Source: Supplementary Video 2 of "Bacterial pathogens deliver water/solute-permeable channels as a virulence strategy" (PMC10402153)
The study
The authors ask what AvrE/DspE-family proteins, large effectors that plant-pathogenic bacteria inject into host cells, do biochemically. One approach is to express them in Xenopus laevis (frog) oocytes and test the cells' behaviour. DspE is from Erwinia amylovora.

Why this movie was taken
It is an osmotic challenge test. Oocytes with the follicular layer peeled off were injected with 2 ng dspE cRNA and left 24 h for expression, then moved from 200 mOsm saline to 40 mOsm saline (5x dilution in pure water). Left panel: Control (water-injected according to the methods; the label says only Control). Right panel: DspE (2ng/oocyte). Five oocytes per panel. Stereomicroscope images (7.5x) with no fluorescent marker; colours are the oocytes' own appearance and lighting. One image every 20 s, played at 3.33 images per second, so many file frames are repeats. No clock or scale bar is visible.

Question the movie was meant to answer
How do DspE-expressing and control oocytes respond over time to the dilute saline, and do they differ?

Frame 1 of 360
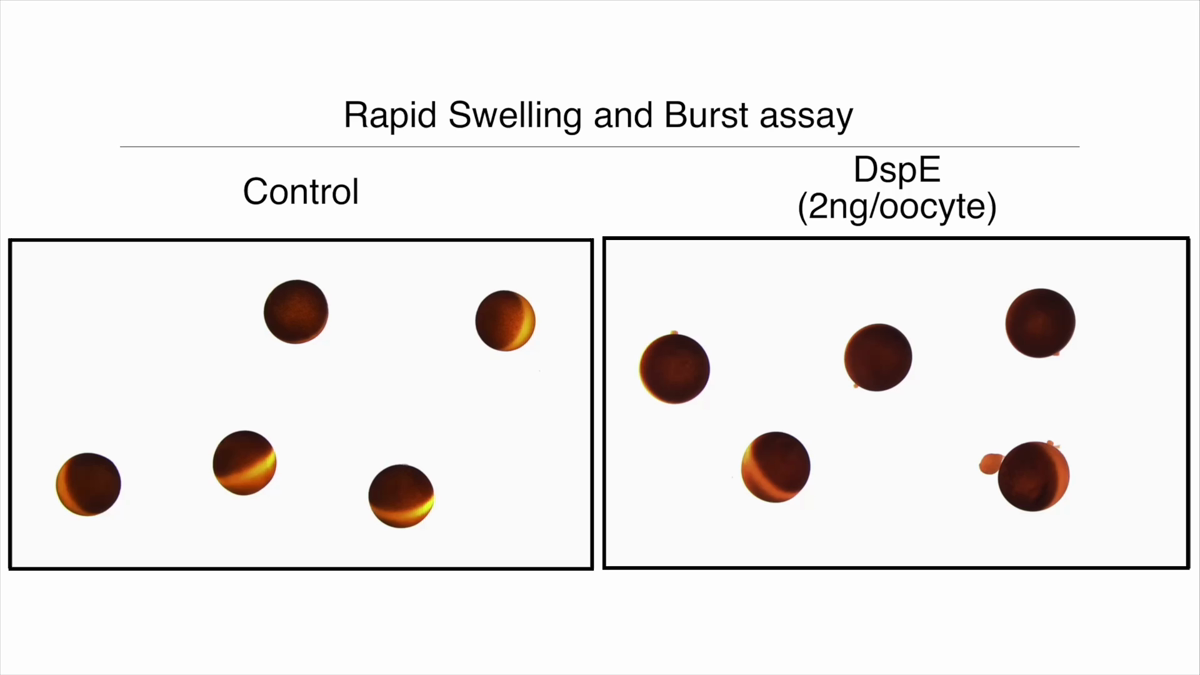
Each sphere is a single Xenopus oocyte, a giant cell with a melanin-rich animal hemisphere and a paler, yolk-packed vegetal hemisphere; cells lying on their sides show both. With the follicle cells removed, the plasma membrane faces the bath, normally supported by the thin, tough vitelline envelope outside it. Native oocytes are known to have low water permeability, so they swell only slowly in dilute medium. The drop from 200 to 40 mOsm creates a strong inward pull on water, and the speed of swelling reports how easily water crosses the membrane, while bursting shows when the surface can no longer contain the volume. The test is whether DspE, made from the injected cRNA, changes that barrier.

The controls are intact, smooth-edged spheres. The DspE oocytes are still round but look roughly a tenth wider, which could mean early swelling if magnification and starting size match; the time since transfer is not shown. One DspE cell has a pale, yolk-coloured lobe at its side and smaller fragments at its edge, and three others carry tiny buds. These are probably cytoplasm escaping through weak points, perhaps the injection wound, so at least one DspE cell's surface seems already compromised. A single frame cannot show whether this preceded the dilution.

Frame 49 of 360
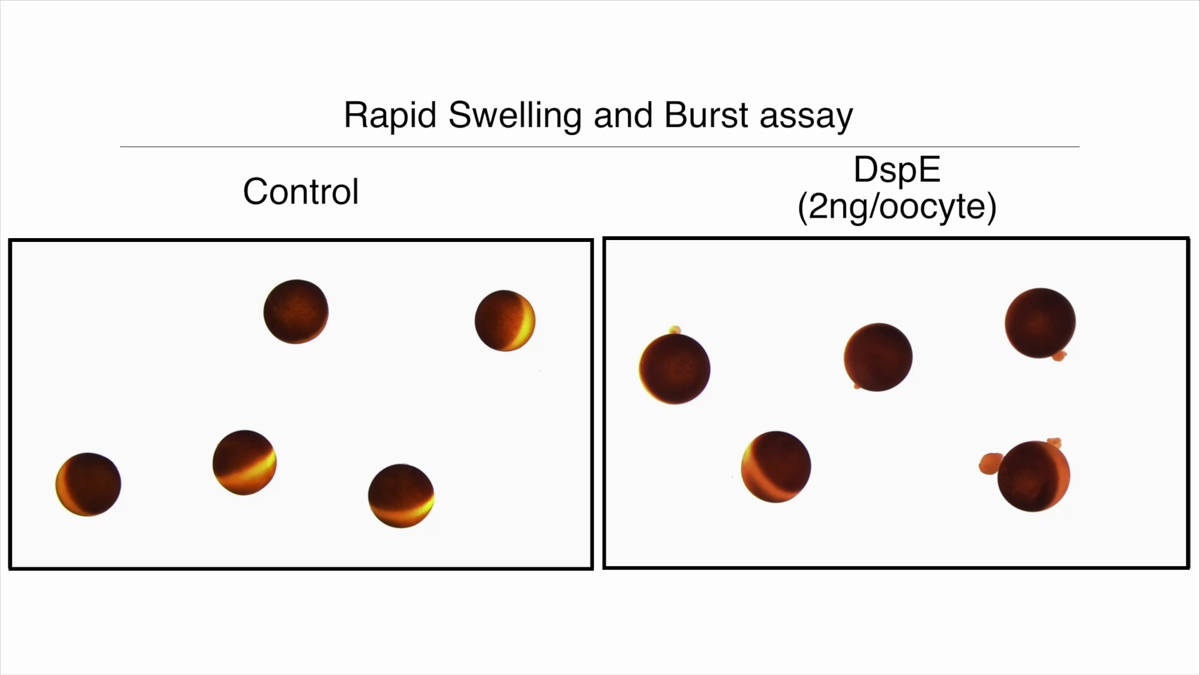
The DspE oocytes are taking up water and are already pushing cytoplasm out through local weak points. The buds on two cells have grown steadily into distinct pale knobs, and the already damaged cell has enlarged a second lobe on its upper edge, while its older side lobe has grown only slightly. The bud on the middle cell has barely changed, and the fifth cell remains smooth. This ongoing growth supports the earlier reading of the buds as escaping yolky cytoplasm rather than stuck debris.

Both groups swell, but the DspE cells do so faster. In these first 2 min their bodies widen by about 1.1 to 1.5%, a volume gain of roughly 3.4 to 4.5%, even though four of them are leaking. The smooth-edged controls widen by only 0.7 to 0.9%, about 2.1 to 2.6% in volume. If the controls were water-injected as the methods say, a needle wound alone does not explain the extrusion. Faster water entry through DspE-altered membrane would explain both the swelling and the leaks, though a more concentrated cell interior could also draw water faster and a weakened surface could help the leaks.

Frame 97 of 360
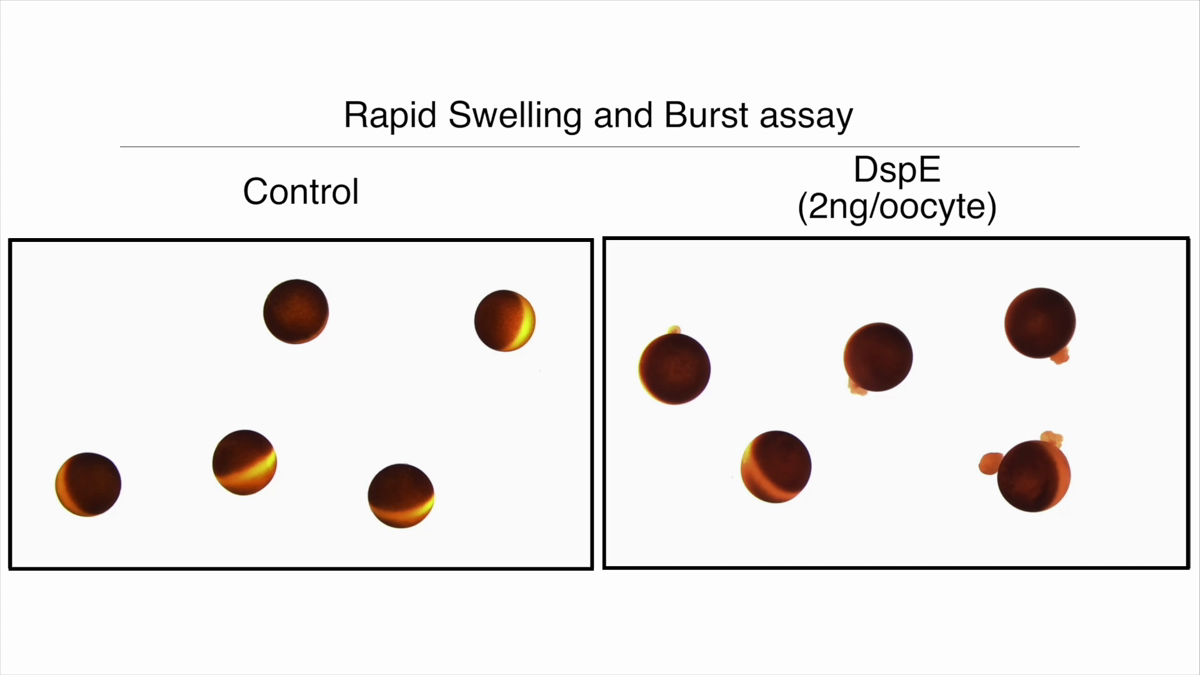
The middle DspE oocyte has now given way at its weak point. Its bud stayed tiny for about the first half of the interval, then quickly grew into an irregular, pale mass. This delay fits pressure building up until a small gap in the membrane or vitelline envelope widened and let yolky cytoplasm through. The gap itself is not resolved.

Two other DspE cells also keep losing contents: the knob on the upper right cell roughly doubles in area, as does the upper lobe of the already damaged cell. That cell's older side lobe stays about the same, so its outflow now favours the newer exit; the old one may be plugged by yolk. The upper left cell's bud barely changes, and the fifth cell remains smooth.

The DspE bodies still swell while they leak. The upper left, damaged and fifth cells gain about 3% in volume in these 2 min, but the middle and upper right cells gain only 1.5 to 2%, probably because extrusion now carries away part of the incoming water. The controls keep their smooth outline and gain a steady 2.1 to 2.5%, as expected for slow water entry. The fifth cell has no visible leak yet still outpaces every control, which surface weakness alone would not explain.

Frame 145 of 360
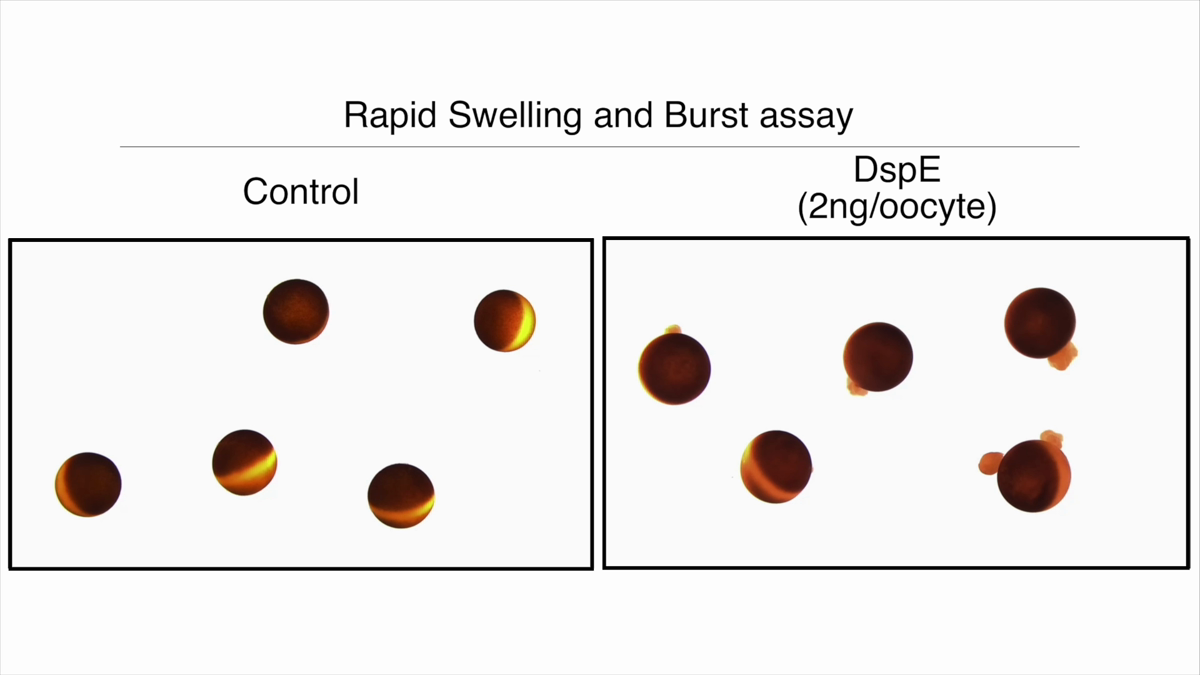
Leakage in the DspE oocytes is now concentrated in one cell. The upper right oocyte keeps extruding yolky cytoplasm, and its knob grows steadily into a broad, lumpy mass. Its body has almost stopped widening, so outflow through an open breach now roughly balances water entry. The middle oocyte's outflow has nearly stopped after its sudden release, and both lobes of the already damaged cell hold about the same size. These two bodies still gain about 2% in volume over the interval, so water is accumulating behind exits that are probably plugged by dense yolk. That argues against a lasting loss of pressure as the reason for the stall.

The fifth DspE oocyte, smooth until now, shows a very small bump on its pigmented edge at the end of the interval. This may be its first breach, but it needs to persist or grow to count as one. Before the bump appeared its body had gained about 9% in volume since the movie began, against 6 to 7.5% in the controls over the same time, so this cell swelled faster while it was still whole.

The controls remain smooth and keep widening slowly, by about 0.7% in this interval.

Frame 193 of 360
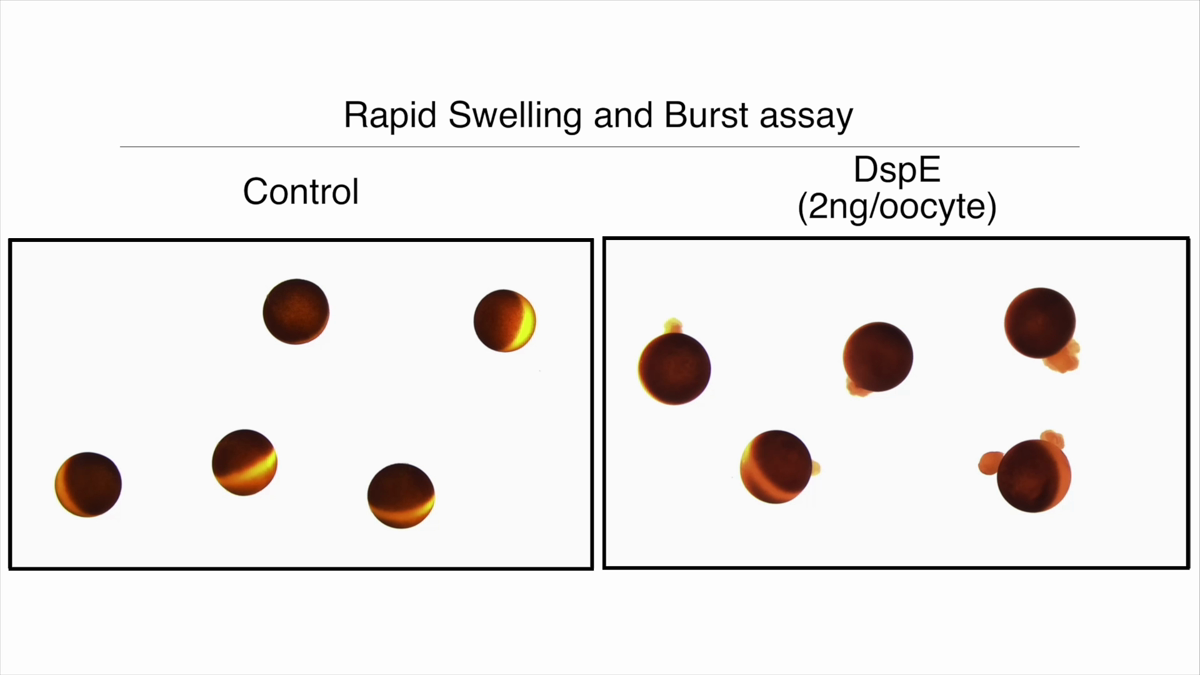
All five DspE oocytes have now breached. The fifth cell's tiny bump has persisted and grown steadily into a pale knob, confirming a leak that began at the start of this interval. The knob emerges through the dark animal surface yet is pale. Because melanin is known to lie mainly in the cortex, the escaping material is probably deeper, yolky cytoplasm rather than a bulge of intact pigmented surface.

The upper left cell's long-stalled bud has also lengthened outward, about doubling in area, so pressure is driving flow through that gap again. The upper right cell keeps adding lumps to its mass, while the middle cell gains only a little and the already damaged cell's lobes barely change.

The staggered starts suggest that the cells differ in DspE level, water entry or envelope strength. Four DspE bodies still widen, and the fifth widens most, so its small leak does not yet keep up with water entry. The upper right body stays constant because its larger leak carries the gain away. Every control remains smooth and widens slowly, by about 0.6 to 0.7%. The controls are therefore swelling without breaking, which links failure in dilute saline to DspE rather than to swelling of any amount.

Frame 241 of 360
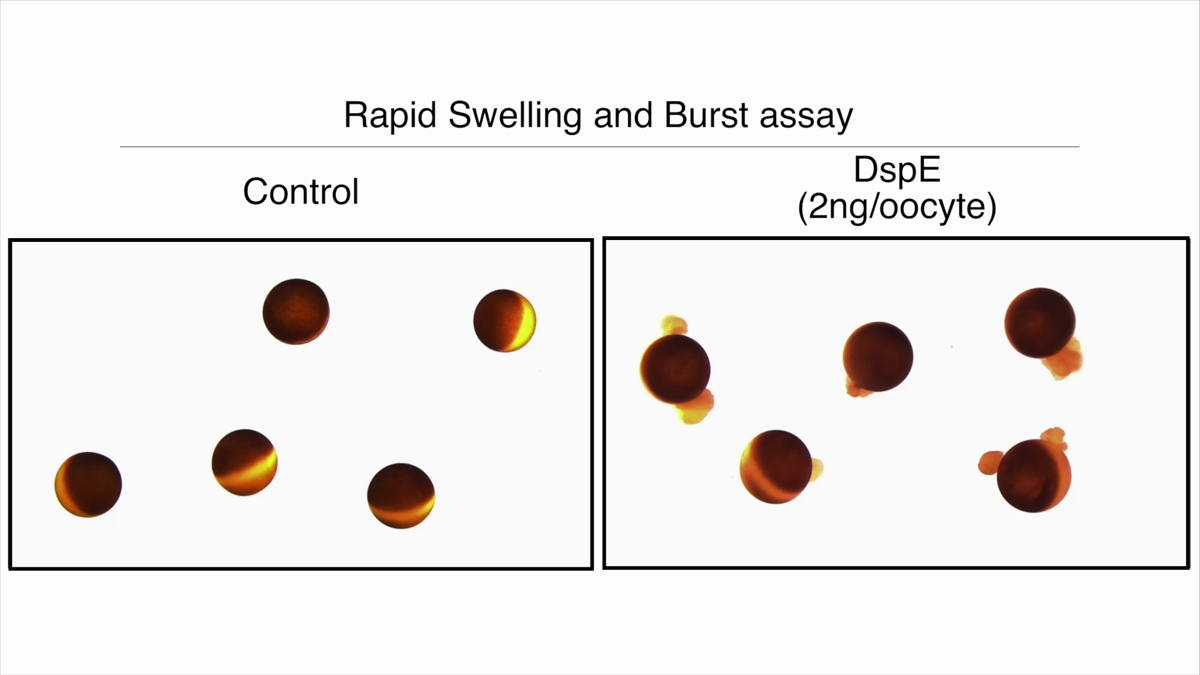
The upper left DspE oocyte has burst at a second site, nearly opposite its older bud. Its surface there looked intact until past mid-interval. A short tongue then emerged, and within about 20 s a large, pale mass of yolky cytoplasm came out abruptly before the outflow slowed. The cell body narrows by about 3.5% at the same time, losing roughly a tenth of its volume and returning to its width at the movie's start. This is the first clear shrinkage after a breach, as expected if a stretched envelope recoils when pressure is released. The older bud still widens afterwards, so some pressure probably remains.

Two well-separated exits, here and on the already damaged cell, make a single injection wound an insufficient explanation. More likely, water entry outpaces the slow leak until another weak spot fails: this cell had widened up to the burst, faster than the controls early on. DspE could also weaken the surface.

The upper right mass and the damaged cell's upper lobe each gain about 40% in area, and the fifth cell's knob roughly doubles while its body still widens. The middle cell hardly leaks but gains about 1% in volume, so water is still entering behind its stalled exit. The controls stay smooth and widen by another 0.6 to 0.7% under the same osmotic challenge.

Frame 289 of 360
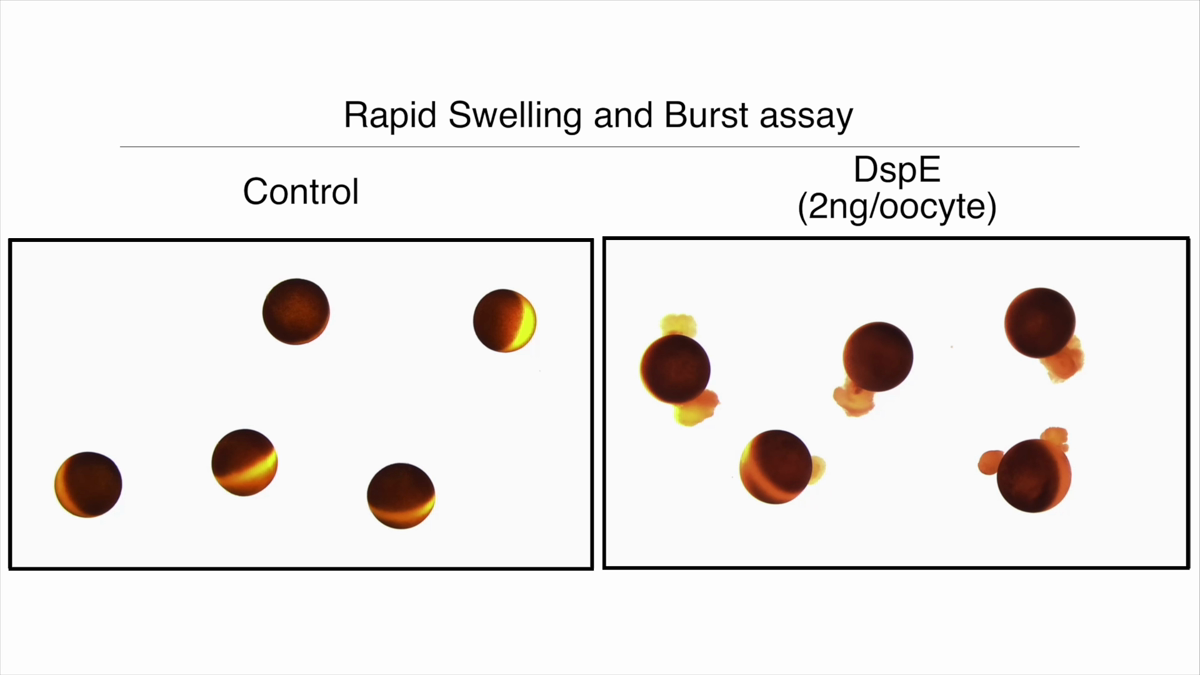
The middle DspE oocyte has ruptured again at its old exit, so its long pause was not the end of water entry. Its extruded mass lengthens slightly at first, then yolky cytoplasm surges out around mid-interval, carrying the older material outward on a narrow neck and about quadrupling the extruded area. Outflow then slows. This stop-and-go pattern fits continued water uptake rebuilding pressure behind a yolk plug or a tight gap until it gives way. During the pause the body had gained about 4% in volume with almost no outflow, and it stopped widening when the exit reopened. The plug itself is not resolved.

The body shrinks by less than 1% in volume, unlike the upper left cell after its second burst; incoming water may replace much of the lost volume. That upper left cell still widens its older bud by about half in area while its body keeps a constant width, so water probably still enters as fast as material leaves. The other three DspE cells leak slowly: the fifth cell's knob grows most, by about 70%, and its body is the only DspE body still widening.

The controls remain smooth and widen slowly, so sustained rupture is still confined to the DspE cells.

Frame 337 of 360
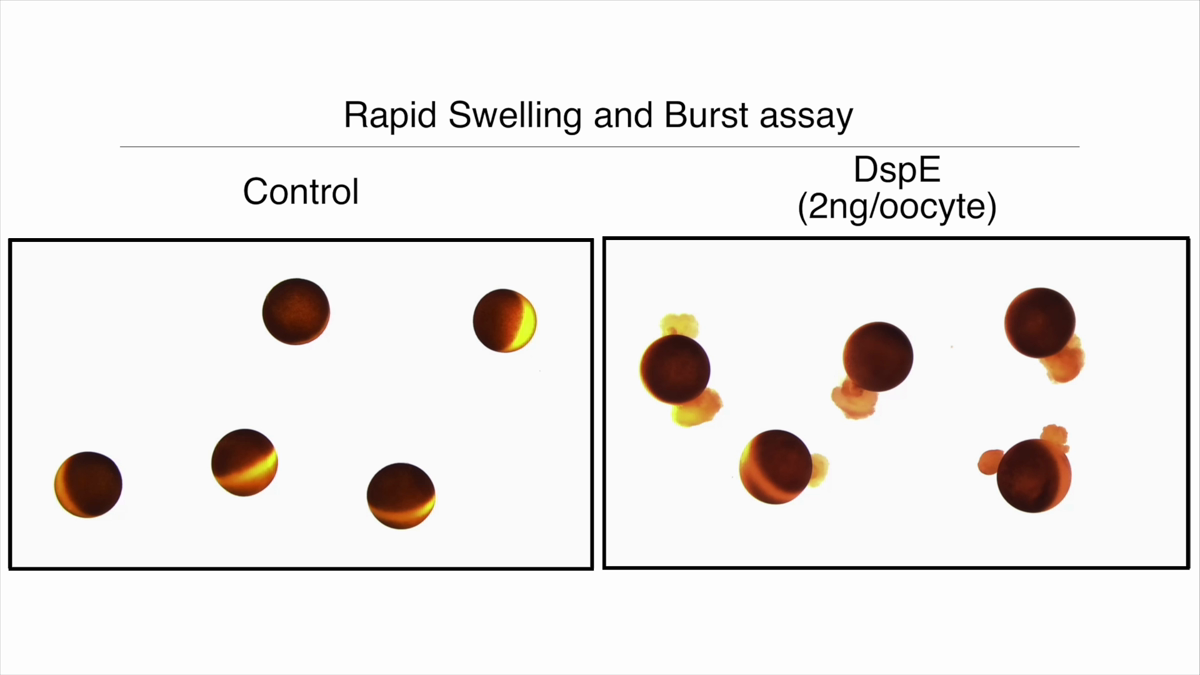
The DspE oocytes are now in a slow-leak phase, with no new exit and no sudden burst. The middle cell adds the most material: after its second rupture, fresh material gradually fills the narrow neck next to the body, while the far end of the extruded mass barely advances. Its exit therefore remains open, and continued water entry probably keeps pushing out yolky cytoplasm while the body holds a constant width. The darker patch in the neck may be cortical pigment carried out with the yolk, or simply thicker, overlapping material. The fifth cell's knob grows by more than half in area, and both masses of the upper left cell enlarge slowly; the other two cells change little.

Four DspE bodies have stopped widening, which fits leaks that now match water entry, so the envelopes still hold most of each cell. The fifth, with the latest and smallest leak, still gains about 1.5% in volume. All five controls remain smooth and gain 1.6 to 1.9%. Control and DspE bodies can no longer be compared as swelling rates, because the leaking cells lose what they take in. The contrast in rupture supports faster water entry with DspE, but by itself it cannot separate this from a weakened surface.

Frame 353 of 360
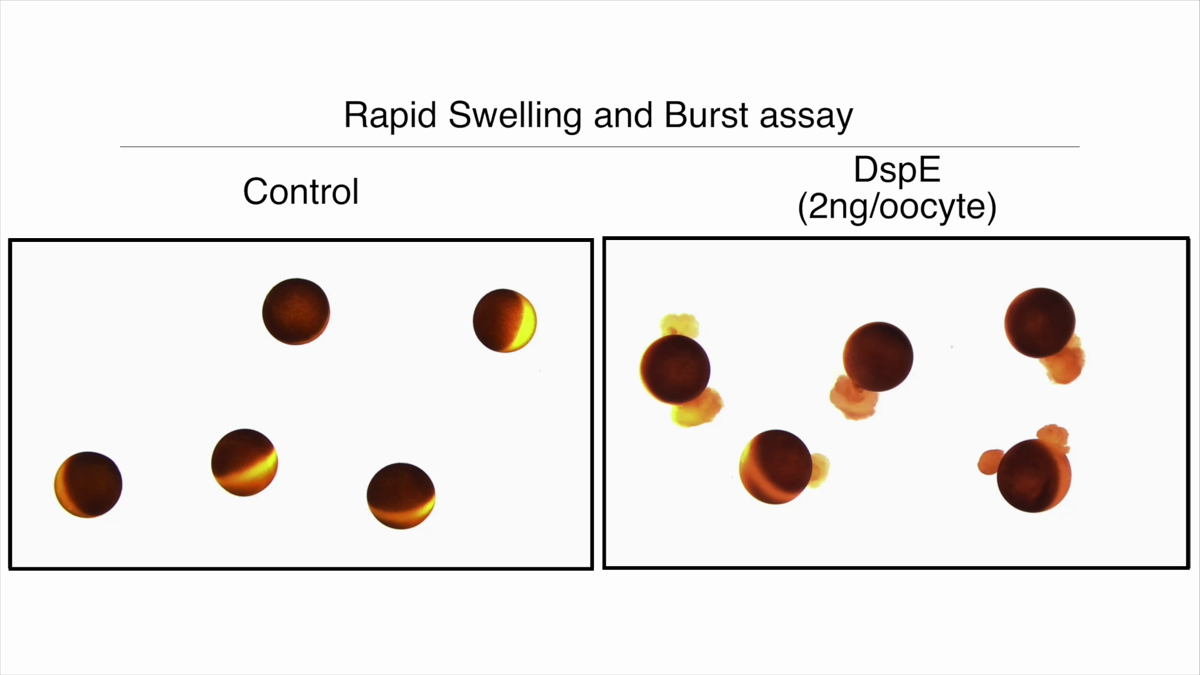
The middle DspE oocyte is still leaking through its reopened exit. Newly extruded yolky cytoplasm has spread sideways against the cell, so the narrow neck is now a broad lobe almost as wide as the older mass, whose far end has scarcely moved. Fresh material seems to be piling up at the gap rather than pushing the whole plume outward, as expected for slow, low-force outflow after the earlier surge. Continued water entry probably drives it, because recoil of a stretched envelope alone should narrow the body, and its width stays constant.

The other four DspE cells change little, and no new breach appears. All five DspE bodies stay round, so most of each cell remains held inside its envelope: they have ruptured locally rather than disintegrated.

The controls are still smooth near the end of the movie, although they have widened steadily by about 4.5 to 5.4%, a volume gain of 14 to 17% in nearly 15 min. They therefore tolerate this much swelling without leaking. Five of five DspE cells against none of five controls is a clear difference, most simply explained by DspE speeding water entry, with surface weakening still not excluded.

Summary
A Xenopus oocyte in dilute saline gains water at a rate set by plasma-membrane permeability, while the vitelline envelope resists expansion until a weak point fails. Times count from the movie's start at one image per 20 s (eight file frames per image), because the time since transfer is unknown. At 0 min, four DspE oocytes already carried buds or lobes. In the first 2 min the DspE bodies gained about 3.4 to 4.5% in volume, against 2.1 to 2.6% in the controls. By 4 min (frame 97) the middle cell had released yolky cytoplasm, and from 6 min (frame 145) all five leaked. The upper left cell burst at a second exit at about 9.5 min and its body lost a tenth of its volume; the middle cell surged again at about 11 min. By 14.7 min (frame 353) leakage was slow and four DspE bodies had stopped widening. The controls never ruptured, but they swelled steadily throughout, by 4.5 to 5.4% in diameter (14 to 17% in volume).

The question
They differ clearly in rupture: all five DspE oocytes leak cytoplasm from 6 min on, against none of five controls. They also differ in early swelling: every DspE body gains volume faster than every control in the first 2 min, despite four leaks. The cleanest case is the fifth cell, which gained about 9% before its first leak, against 6 to 7.5% in the controls over the same time. A weak surface alone would not make an intact cell swell faster, so faster water entry is the best reading. This probably understates the effect, because the DspE cells were already a tenth wider at frame 1 and may have been partly diluted. A higher internal solute content is not excluded, water permeability was not measured directly, and surface weakening may still help rupture. The study's AvrE movie shows the same pattern: its effector cells start about 9% wider while still unbroken, swell faster and mostly burst, while its controls swell slowly and stay whole. In bullfrog oocytes, aquaporin-1 likewise causes swelling and breakage within 5 min while water-injected controls stay intact (PMC5936062). One batch of five cells limits generality.

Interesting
First, two DspE cells leak from two separate sites, so one injection wound cannot explain every exit, although the authors' caption for the AvrE movie names the injection site as the main one. Local envelope or cortex weakness is likely (moderate confidence). Marking the needle site and imaging a labelled envelope would test this.

Second, the middle cell leaks, stalls, then surges from the same exit. During the stall its body kept gaining volume, about 4%, and it stopped when the exit reopened. Pressure therefore probably rebuilds behind a yolk plug (fairly confident about the rebuilding, less about the plug), though a widening tear could do the same. Raising bath osmolarity during a stall should prevent the surge if water entry drives it.

Third, extruded cytoplasm stays as cohesive lumps beside the cell rather than dispersing. Yolk platelets may hold together at low ionic strength, or bath calcium may seal the exposed surface, as calcium entry does at membrane wounds in many cells (PMC10050709) (clumping is clear; cause is a guess). Varying bath calcium and salt at constant osmolarity, with a membrane dye to see whether the lumps are enclosed, would separate these.

